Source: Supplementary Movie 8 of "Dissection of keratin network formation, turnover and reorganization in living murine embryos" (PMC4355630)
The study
The authors made a knock-in mouse in which the keratin 8 gene carries a yellow fluorescent protein tag (Krt8-YFP) in place of the untagged protein, and use it to film the keratin cytoskeleton in living tissues and pre-implantation embryos.

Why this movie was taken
It belongs to a series following keratin in embryos of successive ages, from the 8-cell stage onward; this one is a late blastocyst. The embryos in this series are described as homozygous Krt8-YFP, free-floating in medium at 37°C, with no drug or other treatment. There is a single panel and one channel, Krt8-YFP, apparently shown in inverted grey (darker = more fluorescence). The paper names two kinds of signal: filaments in the cytoplasm and fluorescence at cell borders, in the outer trophectoderm cells. Confocal images in the paper are maximum projections of 1 µm steps through about half the embryo. One frame every 60 s; the printed clock runs from 00:00 to 29:00 min. Scale bar 10 µm.

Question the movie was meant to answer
How do the keratin filaments and the cell-border signal behave over about half an hour at this stage?

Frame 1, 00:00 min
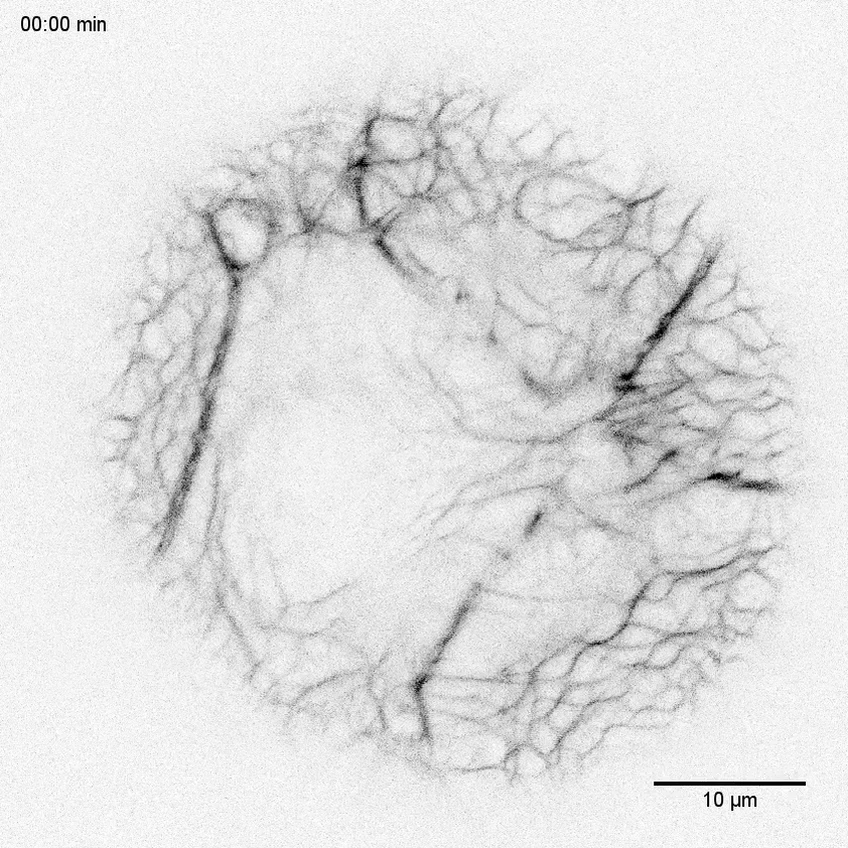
The trophectoderm, the epithelial shell of the blastocyst, has already built an extensive keratin cytoskeleton. Keratin 8 forms filaments by pairing with a type I partner, mainly keratin 18 in simple epithelia, and every Krt8 molecule here should carry YFP, so the signal reports total keratin 8. In other epithelia, filaments are anchored at desmosomes, linking neighbouring cells into a sheet that resists stretch; this shell must hold against the fluid pressure of the blastocoel. Such networks also remodel by subunit exchange, bundling and sliding while keeping their overall form.

In this embryo, the cells carry both keratin pools. Thick, fairly straight bands several micrometres long run along apparent cell borders, some continuous, others broken into segments, consistent with keratin concentrated at desmosome-rich contacts. Finer filaments join into a polygonal mesh in the cytoplasm, and a bundle fans out from the end of one border, suggesting anchorage there. Filaments also curve around pale ovals, which are probably nuclei, though no marker confirms this. The large pale region has few filaments; it may be a thinly stretched cell or a part of the shell outside the imaged depth.

One frame cannot show turnover. The next half hour tests whether borders persist while the mesh rearranges.

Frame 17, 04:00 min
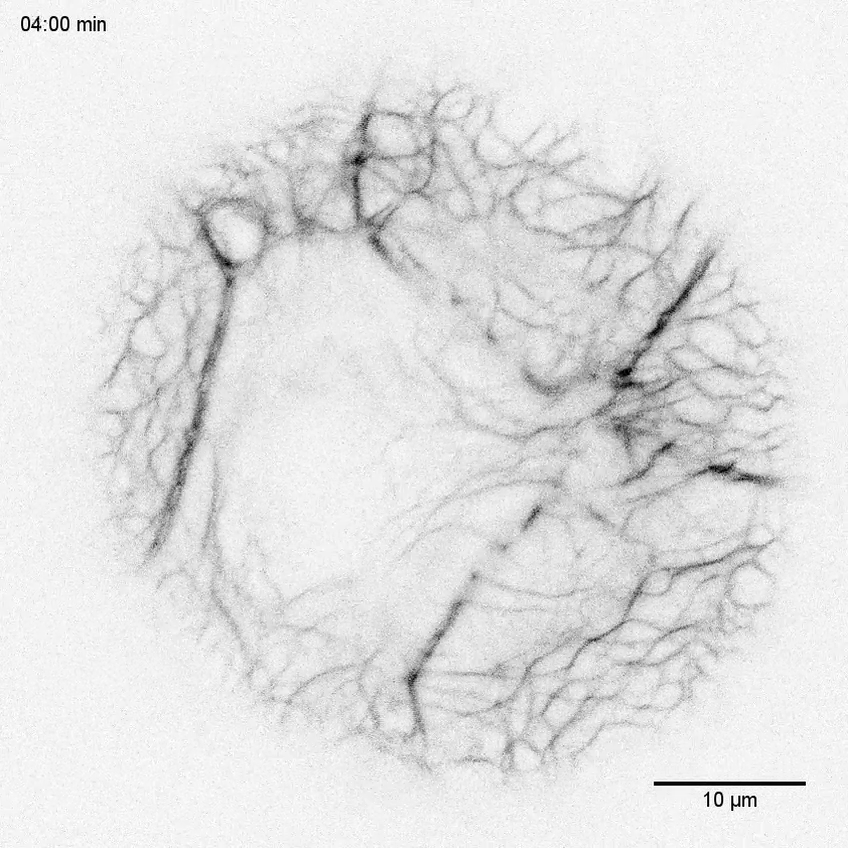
The trophectoderm keeps its keratin-rich contacts in place while making small changes in the filaments between them. The border bands retain their lengths, junctions and even the gap in the segmented band; they shift by only about half a micrometre, along with the whole embryo. This fits keratin held at desmosome-rich contacts, although stable shape does not exclude subunit exchange within the bands.

The cytoplasmic mesh adjusts within minutes without coming apart. In the cell beside the segmented border, a narrow eyelet already present in the thick wavy bundle widens a little, and a second, fainter strand beside the filament crossing from that border becomes clear within the first minute. Near the convergence of borders, a long oblique strand shortens to a fragment by 4 min. The oval loop near the embryo's upper edge keeps its outline, while a smaller oval nested in it flattens.

Filaments are probably sliding and parting locally, perhaps pulled by actomyosin or motor-driven transport, rather than disassembling wholesale. A small change in depth could contribute, especially to the fainter strand.

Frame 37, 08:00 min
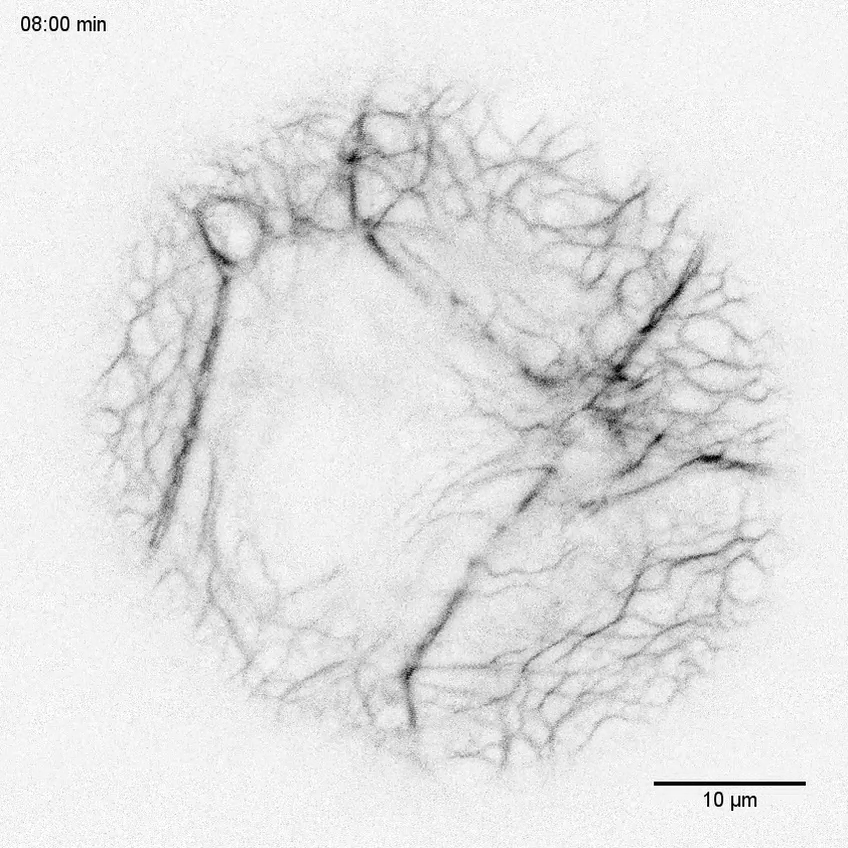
The trophectoderm holds its main borders while the filaments near their convergence begin to lose their smooth course. Along the segmented border, faint signal spreads into part of the gap, but the inner rod and the outer stretch remain clearly separate. Between the large pale cell and its upper neighbour, faint signal also fills the spaces between the spots. In this mouse line, late-blastocyst borders carry desmosomal keratin spots joined by fine subcortical filaments (PMC7010626), so such a string may be forming; a slight tilt could also reveal it, since one side of the embryo shifts more than the other. The neighbouring thick border gains a thin extension.

The filaments change more. From the darkest border knot, an arched bundle straightens and meets a short oblique fragment by about 7 min, forming one long strand by 8 min, while its side branch is lost. From 7 min the smooth arc in the pale cell that feeds the convergence kinks, and the filaments hanging from the segmented border turn wavy. Buckling in two cells together suggests that tension falls across this region, or that it is being compressed.

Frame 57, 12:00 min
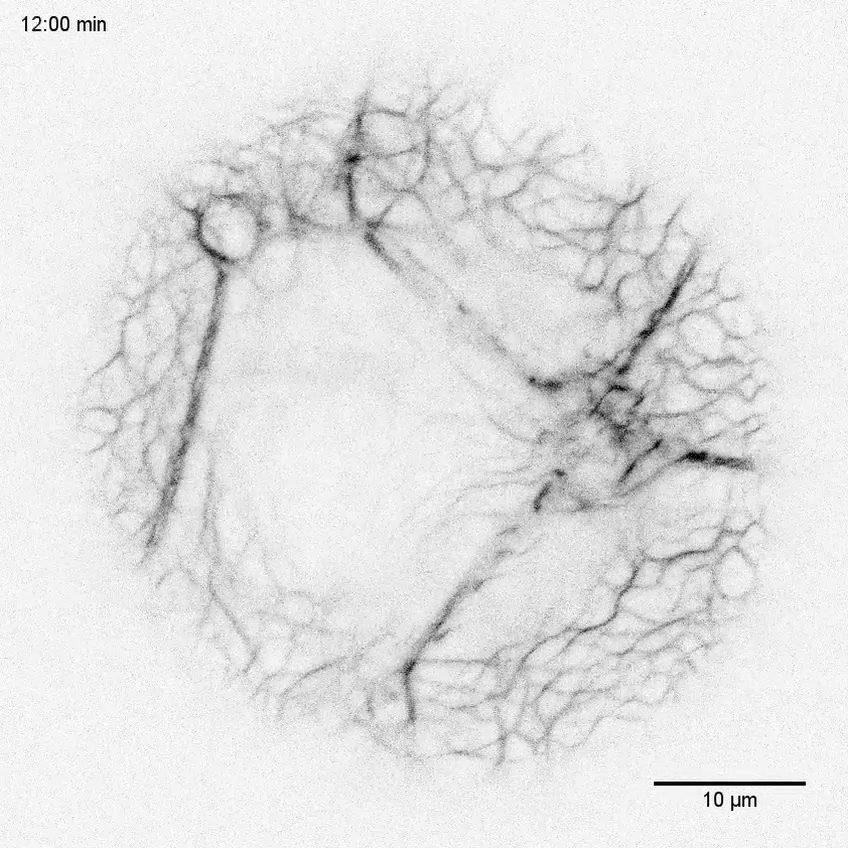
The trophectoderm narrows where several borders converge, and the filaments there buckle and retract. From the short rod at the inner end of the segmented border to the darkest border knot, the distance falls from about 12.7 µm to 11.4 µm, while the large pale cell on the other side widens by nearly 1 µm. A rolling embryo could produce part of this, but local contraction, perhaps by actomyosin, fits the buckling better.

The wavy filaments on the segmented border shorten minute by minute until only short rods remain beside it from about 11–12 min. Its outer stretch becomes paler and broader, as a tilting contact wall would, while the rod stays dense beyond the gap. The recently straightened bundle bends at its free end from 9 min, sags into an arc and by 12 min reaches that rod, so it has probably lost tension.

The pale cell's arc keeps its upper stretch below the seam but folds more sharply near the convergence. There, a diffuse patch sharpens into a loop about 3 µm wide, consistent with local rebundling. The thick bands elsewhere persist.

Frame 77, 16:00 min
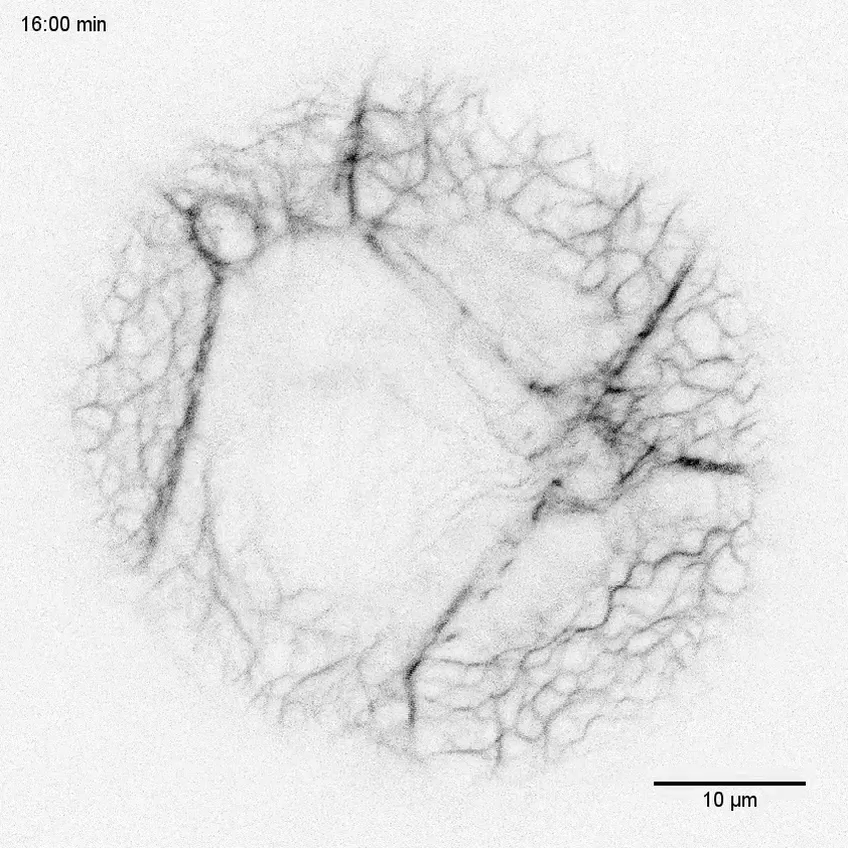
The trophectoderm reaches its tightest state around the convergence, and its filaments fold most sharply. The distance from the segmented border's inner rod to the darkest border knot bottoms out at about 11.0 µm at 15 min, some 13% below its length at 8 min.

Beside the segmented border, the broad outer stretch narrows to a thin line from about 14 min, and the row of short rods stands clear of it, just inside the lower cell. They sit where the wavy filaments retracted, so they are probably stubs still held near desmosomes. As the rods are displaced the same way together, tilt of the contact wall may also separate keratin at different depths.

In the pale cell, the kinked arc refolds into a sharp V by 15 min, and its inner arm forms the straight line that seems to prolong the thick border. That line is therefore probably a cytoplasmic bundle. The loop loses its open shape, and the link from the seam's end knot to the thick border fades in the last minute or two.

In the lower cell, the long mesh bundle develops sharper bends from about 14 min while staying continuous, as expected of buckling under compression. The main thick borders persist.

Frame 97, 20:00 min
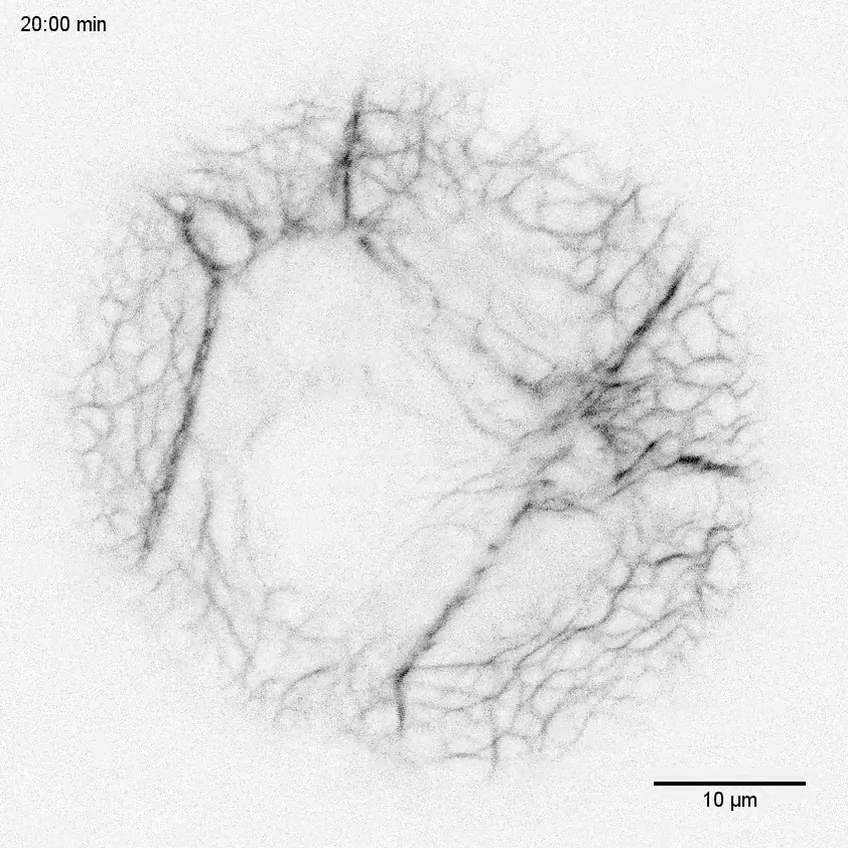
The trophectoderm relaxes around the convergence: the distance across it lengthens again to about 11.9 µm, and the folded filaments straighten. The rods beside the segmented border draw close to it from 18 min and nearly all merge with it by 20 min, leaving a beaded band with its dense inner rod. They return together, so they have probably been pulled in along the contact, or the contact wall has tilted back; neither suggests stubs detaching from desmosomes.

Where borders converge, the knot at the seam's end pales and the straight extension frays into fine, roughly parallel strands, mostly after 18 min, as though bundles are unzipping. In the lower cell, the long buckled bundle thins and its inner part straightens among neighbouring filaments, suggesting renewed tension there. The pale cell's arc opens from a V into a smooth, deep curve running about 3 µm below the seam near the convergence.

Fine filaments also emerge beside the seam and faintly around the pale cell's centre; assembly or a depth change could reveal them. The other thick borders persist.

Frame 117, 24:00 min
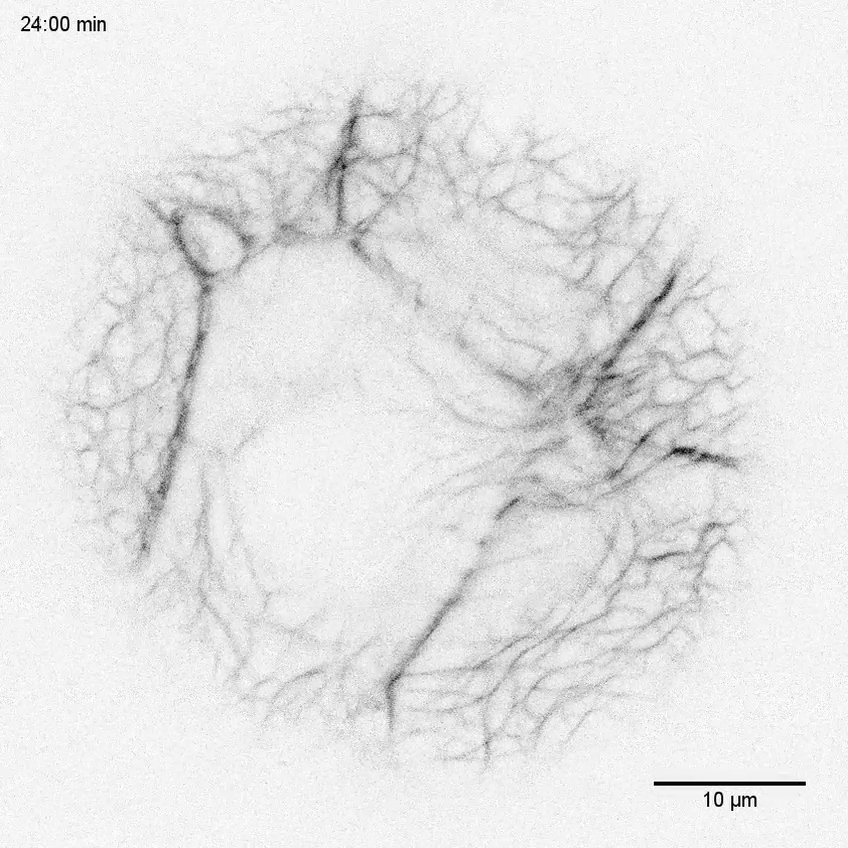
The trophectoderm continues to relax around the convergence, now about 12.5 µm across, and gathers bundles there into a fan. The frayed extension fades over the first two minutes, while strands draw toward a sharper point at the thick border's inner end and spread into the neighbouring cell. This point is probably a desmosome-rich corner where several cells meet.

The pale cell's arc flattens into a shallow curve. Its long upper stretch breaks up and dims at 22 min but is traceable again by 23 min, so it probably left focus or thinned briefly rather than being released.

From about 23 min a fine, straight filament appears from the segmented border into the lower cell and is about 5 µm long by 24 min. It starts near the place where the wavy filament hung earlier, so that anchorage has probably survived the loss of its filament. In this mouse line, new keratin particles form beside border desmosomes and elongate into the network (PMC7010626); growth of that kind fits, although the filament could also have risen into focus.

The border itself remains a beaded stretch with a weak gap before its dense rod. In the lower cell, filaments curve more smoothly around the pale oval. The main thick borders persist.

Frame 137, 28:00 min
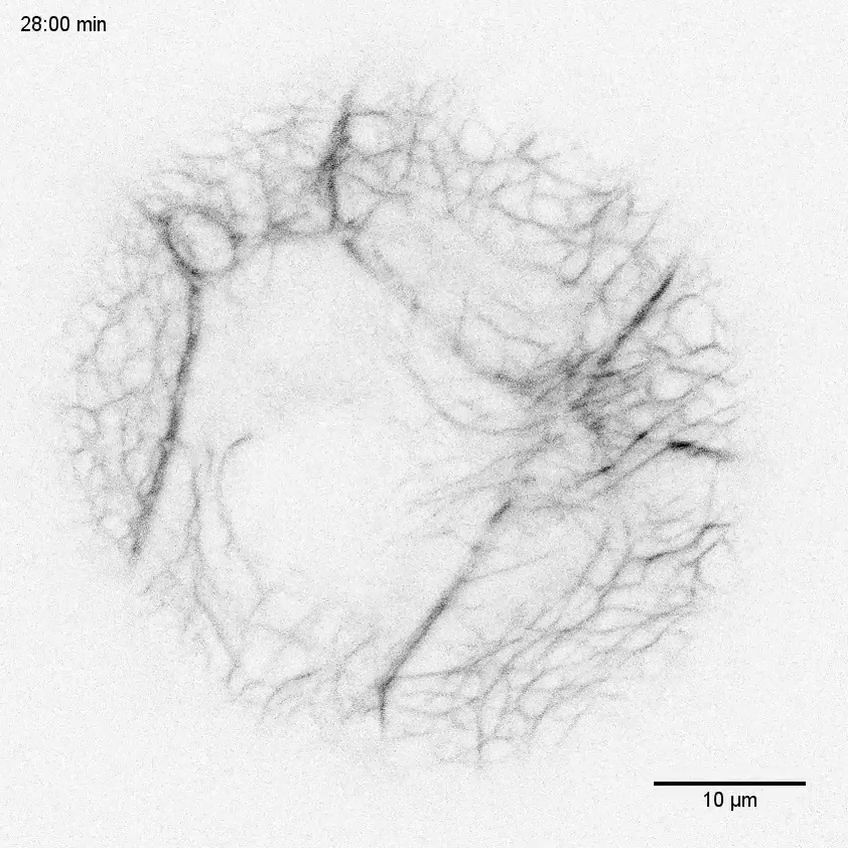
The trophectoderm regains its earlier width around the convergence, about 12.9 µm, and keeps its keratin gathered there while reworking the strands alongside. The fan still meets at a small dark point near the inner end of the thick border, which strengthens the reading of a lasting anchorage. Just beside it a rounder mesh opening appears by 27 min, and a short bundle on the far side gains a tail that links into a longer, straighter strand, so bundles part and rejoin around a fixed point.

The new filament from the segmented border lengthens to about 6.5 µm and stays straight, as expected if it is growing or being joined end to end under tension. That border keeps its beaded band, weak gap and dense rod.

Beside the upper border, the oblique strand rising from its inner end breaks up by about 27 min, leaving shorter curved links. In the pale cell, fragments beside the oval already form a continuous hooked filament by 25 min, and its tip becomes denser by 28 min. End-to-end joining could produce these longer filaments; a small tilt could also reveal them. The main thick borders persist.

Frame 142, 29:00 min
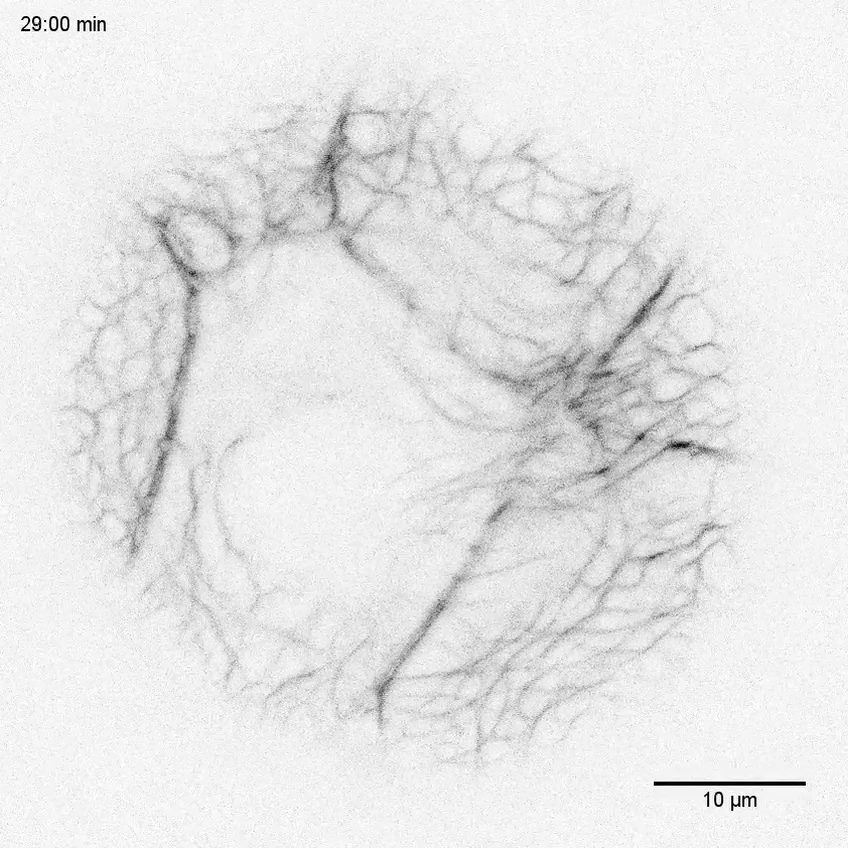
In this last minute the trophectoderm changes little: its main border bands and mesh hold. The fan where borders converge still meets at the same small dark point, the segmented border keeps its dense inner rod, and the new filament from that border and the hooked filament in the pale cell both persist. The hook's tip is fainter, which over one frame could be a change in depth.

Over the half hour, thick border bands keep their positions, while finer filaments bend, retract, split, rejoin and reappear within minutes. Much of this accompanied one episode: the region where borders converge narrowed by about 13% between 8 and 15 min as filaments buckled, then widened again as they straightened. The trophectoderm may thus keep its cells mechanically linked while adjusting the network inside them. Contraction by actomyosin could drive the episode, but this movie measures neither force nor subunit exchange, and stable bands could still be turning over.

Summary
The trophectoderm, the blastocyst's epithelial shell, keeps keratin along its cell contacts while continually adjusting the filaments inside its cells. From 00:00 to 29:00, thick Krt8-YFP bands mark the same borders, moving mainly with the drifting embryo. In this mouse line, border keratin spots sit beside desmosomal proteins (PMC7010626); such anchorage probably lets the sheet bear blastocoel pressure.

One episode organises much of the change. Where several borders converge, the distance between two border landmarks stays near 12.7 µm until 8 min, falls to 11.0 µm at 15 min and returns to about 13 µm by 29 min. Filaments turn wavy or kink from 7 min, the wavy ones retract to short rods by 12–13 min, and a mesh bundle bends sharply at 14–16 min. As the region widens, the rods rejoin the border by about 20 min, bundles straighten and a fan gathers at a lasting point. From 23 min a new filament extends from the segmented border, near where an earlier one hung. Local contraction followed by relaxation fits; tilt explains part.

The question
The movie answers the question partly. The border signal keeps its place: the long border left of the pale cell and the thick borders opposite are recognisable throughout, and the segmented border keeps its inner rod and weak gap in every frame. Its fine structure changes reversibly, most clearly when rods separate from it at 11–20 min. The seam above the pale cell stays a string of spots with varying faint signal between them. Cytoplasmic filaments reorganize faster, yet the network persists, and even a small eyelet in the lower cell's bundle remains open for all 29 min.

Total signal falls by nearly a third, with the borders fading too, so general late paling is probably bleaching or focus rather than keratin loss. The movie cannot show whether stable borders exchange subunits, whether fading filaments disassemble, or what drives movement.

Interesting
The convergence narrows by about 13% and recovers, as the pale cell widens by about 1 µm and narrows again. I am confident of the distances, and moderately that real deformation contributes: modelled as rigid rolling of a sphere, the motion explains only about a third of the narrowing. Imaging myosin, membrane and Krt8-YFP in full z-stacks, then inhibiting myosin, would test it.

The late filament starts near an old attachment, as if the contact kept its anchor after losing its filament. Confidence is moderate, because a filament could rise into focus. Desmoplakin imaging would tell.

A keratin ring beside the short upper border on the left survives all 29 min, but lengthens from about 4.5 × 3.9 to 5.3 × 3.6 µm, mostly after 15 min. It could be a mesh opening held by desmosomes or a cage around a structure. I am confident that it persists, but not what it is; desmoplakin, membrane and DNA markers would tell.

